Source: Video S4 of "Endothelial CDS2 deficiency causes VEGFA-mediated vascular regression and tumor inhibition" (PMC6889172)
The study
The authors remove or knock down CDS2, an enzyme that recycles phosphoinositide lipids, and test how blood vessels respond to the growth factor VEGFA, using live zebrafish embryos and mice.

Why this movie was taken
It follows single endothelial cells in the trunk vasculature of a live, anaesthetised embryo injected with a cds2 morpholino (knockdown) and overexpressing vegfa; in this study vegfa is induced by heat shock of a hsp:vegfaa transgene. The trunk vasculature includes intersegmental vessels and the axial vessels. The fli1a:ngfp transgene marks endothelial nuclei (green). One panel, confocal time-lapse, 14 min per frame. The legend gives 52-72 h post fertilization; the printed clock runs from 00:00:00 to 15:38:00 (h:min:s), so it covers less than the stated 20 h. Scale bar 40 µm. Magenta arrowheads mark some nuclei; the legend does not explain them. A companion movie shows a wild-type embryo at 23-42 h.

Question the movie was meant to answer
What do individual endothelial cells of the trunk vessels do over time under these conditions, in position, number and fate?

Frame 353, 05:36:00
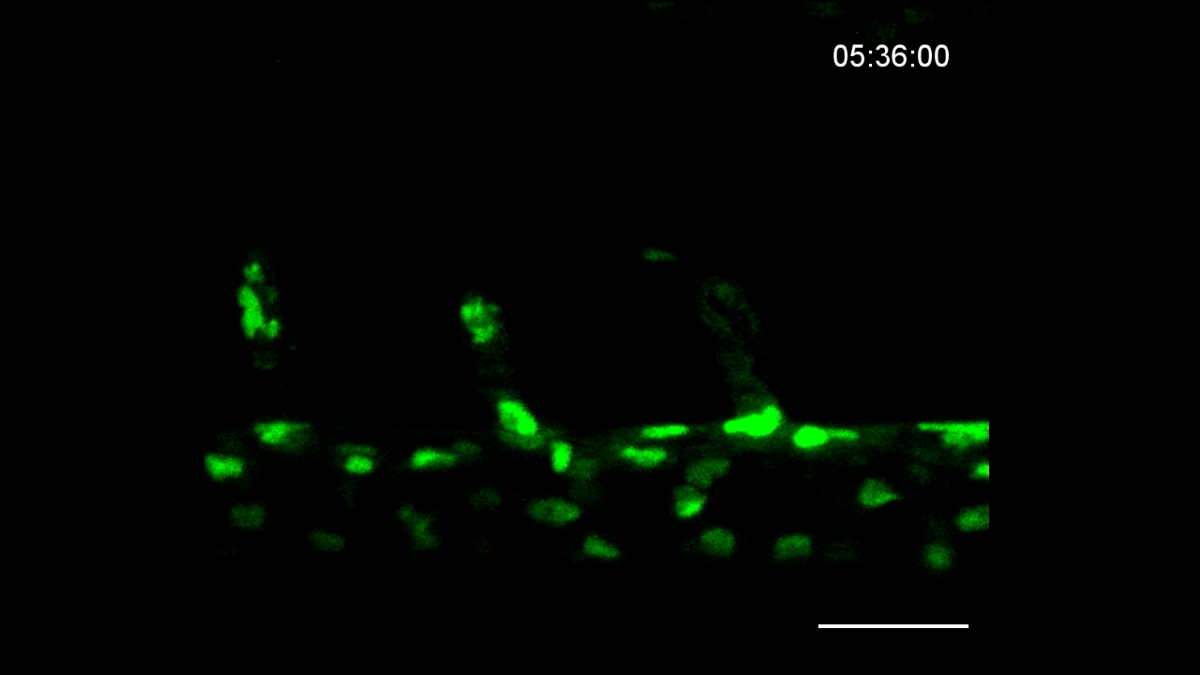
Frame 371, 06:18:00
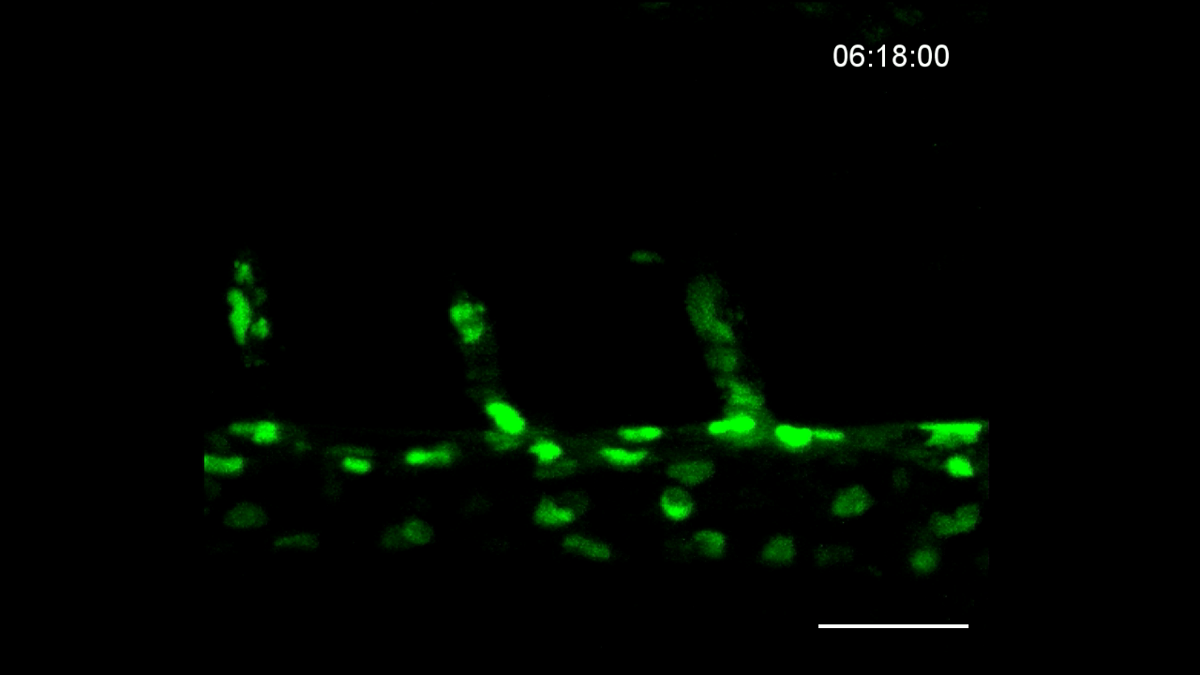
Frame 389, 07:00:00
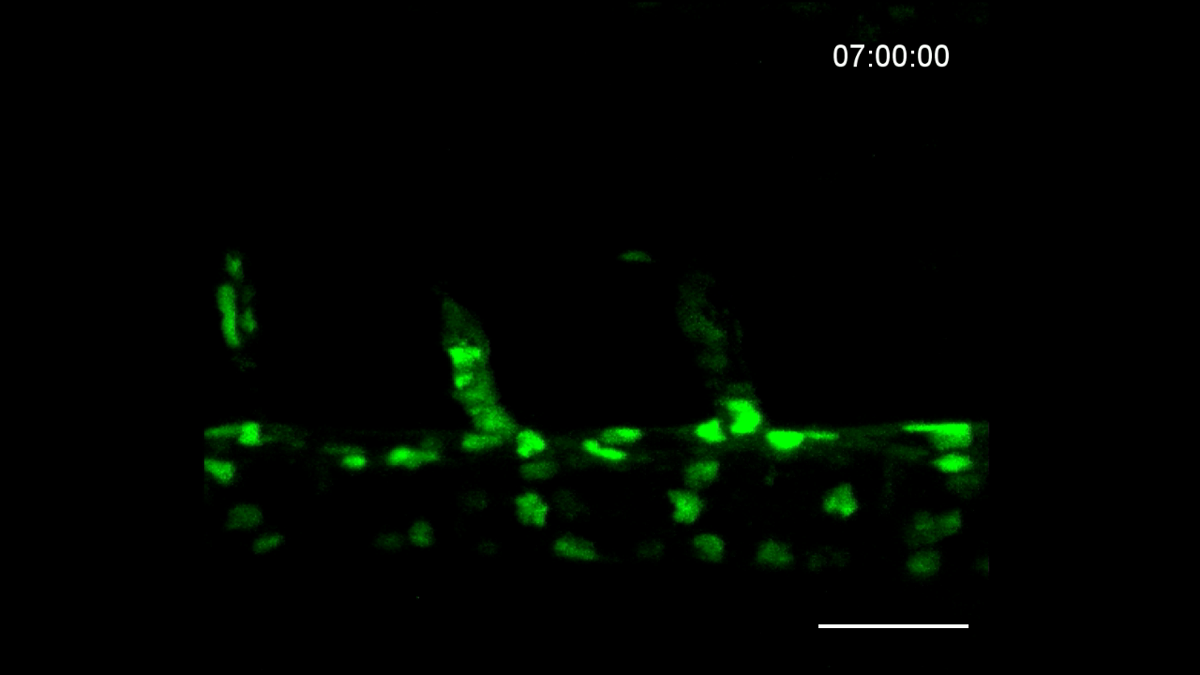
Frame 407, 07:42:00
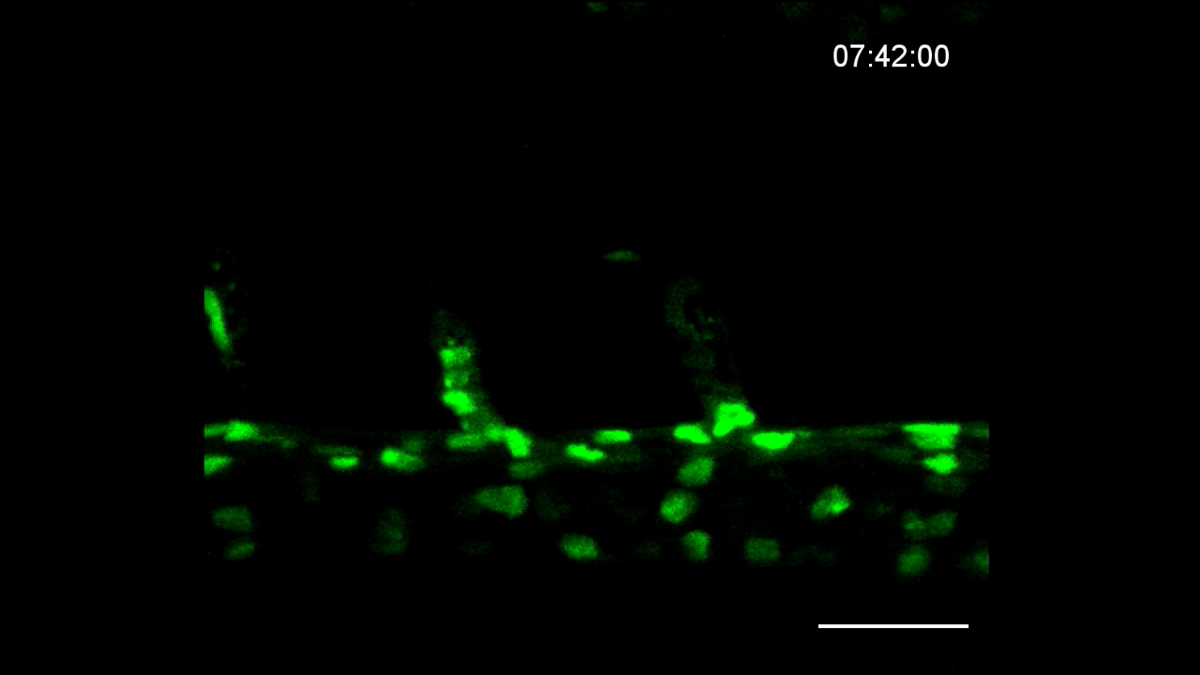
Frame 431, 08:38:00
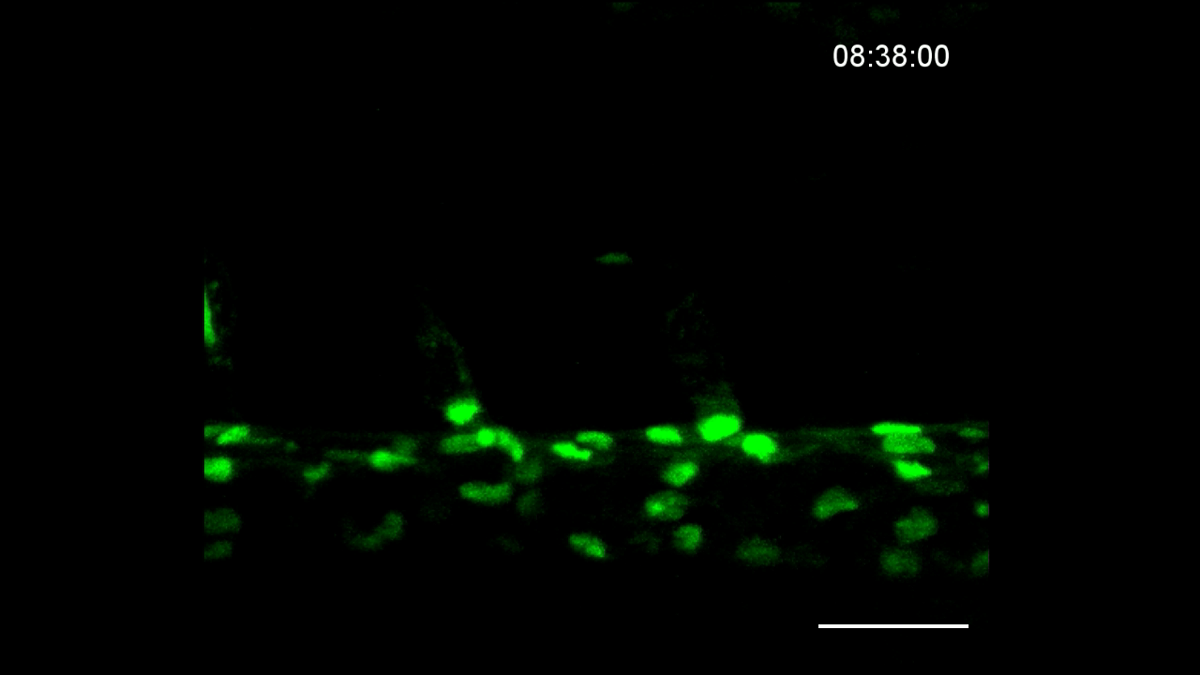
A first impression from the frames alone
The two root cells that die may be sister cells from the one earlier division at that root. Seen: at 05:50 a knob-shaped nucleus disperses into smooth GFP while a flat neighbour stays intact. By 07:00-07:28 the flat nucleus lies to one side and a lobed mass remains at the mouth. At 09:06 that mass shows two lobes. The upper lobe fragments at 09:20; the lower one stands up at 11:26 and is gone by 11:40. The flat neighbour appears to survive in the roof. Inference: the lobed mass may be both daughters, dying about 3.5 h and 5.8 h after division onset, so death may follow lineage or a faulty division and not simply position. The presumed middle-root daughters survive to the end, over 8 h after their division, so division alone is not enough to kill. The notes link only one death to the division.

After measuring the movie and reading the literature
Both daughters of one vessel cell probably die
In a regressing fish vessel, one cell at the vessel's base divides and two nuclei that are probably its daughters break up 3.5 and 5.8 hours later, but this is one pair in one fish, and the movie cannot show that ancestry or a faulty division caused the deaths.

What is missing first: no 3D stack, membrane marker or set of embryos is available, so the cause of these deaths is untested. The finding rests on one of two root divisions in one embryo.

The movie follows nuclei in trunk vessels that regress when vegfa is overexpressed in a cds2 knockdown. The sequence at the right root is real. At 05:50 a knob-shaped nucleus spreads into smooth GFP while a flat neighbour stays sharp. Root signal does not fall, so protein is released, not lost. From 06:18 it re-condenses in two places, one at the flat nucleus's right end and one higher in the stalk. By 07:00 a flat nucleus lies to the left and a lobed mass at the mouth. The mass loses its upper half to fragments at 09:20 and its lower half by 11:40, 3.5 and 5.8 h after dispersal.

Wild-type divisions marked by the authors show the same brief dispersal, and one pair presses back into a lobed mass. Mitosis is thus very likely, and touching lobes need not mean a failed division.

Kinship is probable, not proven. Between 06:18 and 06:46 bodies overlap in a saturated display. Measured against two neighbouring nuclei, the left nucleus at 07:00 is within 1-8 px of the old flat nucleus's place, and the mass is 26-33 px away. This favours the dying pair being sisters (0.7). Areas do not exclude an exchange or a failed division.

The causal step does not follow. In the middle vessel an upper nucleus collapses without a division seen beforehand. The other root division, at 06:46, gives one daughter alive at 15:38 and one with no visible death to about 12:08, after which it is hard to follow. The paper states that about 65% of endothelial cells die; two independent cells would then both die about 42% of the time, so one pair is almost no evidence. Sisters also share position. In wild type, none of three followable divisions shows a daughter breaking up in view, but age and genotype differ.

The paper reports apoptosis and scarce proliferation. Its arrowheads mark both breakups but not the division, and Figs 1, 4, 6, S1, S2, S3 and S7 show no lineage. Correlated sister death is known in cancer cells under cisplatin (PMC6299096). I found no endothelial counterpart. What remains new is one pair linked to one division.

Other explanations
1. Identity exchange at 06:18-06:46: mass is the old flat nucleus plus one daughter. For: bodies overlap and are saturated; areas do not separate the cases. Against: landmark distances, order of humps. About 0.15.
2. Failed division: one two-lobed or binucleate cell dying in two steps. For: lobes touch from 07:00 to 09:06, lower piece erodes gradually, knob (about 700 px by subtraction) and mass (726 px) have equal area. Against: two re-condensation sites; a wild-type pair also rejoins. About 0.1.
3. No mitosis; 05:50 is a leaking or dying nucleus. Against: smooth, signal kept, nuclei re-form. About 0.05.
4. Lower piece is a resident roof nucleus. For: flat rendering, crowded roof. Against: the dim flat nucleus to the right is separate and persists after 11:40. About 0.05.
5. Cause of death is position at the regressing mouth or general PIP3 loss and FOXO1 activation. Compatible with the sister reading, favoured as cause, not tested at single-cell level here.

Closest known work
Nearest opened: PMC6889172 (source): same movie; reports apoptosis and scarce division, marks the deaths, not the division or kinship. What is left as new is only the link of one death pair to one division.
PMC6299096 (passages read): sister colon-cancer cells under cisplatin have correlated times to death (rho about 0.64, 93 pairs), not explained by proximity. Same: sisters share death. Differs: culture, drug, many pairs.
PMC6031709 (passages read): endothelial apoptosis in zebrafish brain vessel pruning, similar nuclear marker (fli1a:nEGFP); no link to division in the passages read.
PMC4610218 (passages read): endothelial mitosis in zebrafish sprouts; daughters stay attached by a bridge; no link to death in passages read.
PMC7058007 (passages read): CDS2-deficient endothelium inhibited by VEGFA; CDS2 siRNA lowers HUVEC proliferation without inducing apoptosis; no sister tracking in passages read.
PMC11379398, PMC6120658 (abstract openings only): apoptosis after nuclear reassembly defects or mitotic arrest.

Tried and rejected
Measurements that went against or did not help: red and blue channels as an unsaturated copy show only compression edges; areas fit both the sister and exchange readings; knob and later mass have similar area, so area does not prove division; middle-root pair did not visibly die; an undivided nucleus died; S3 pairs did not die, but that is another genotype and age. The first reader's claim that both middle daughters survive to the end is narrowed: the lower cannot be followed with certainty after about 12:08. The brightness change near 01:52 precedes the event. Searches gave no endothelial sister-death report.

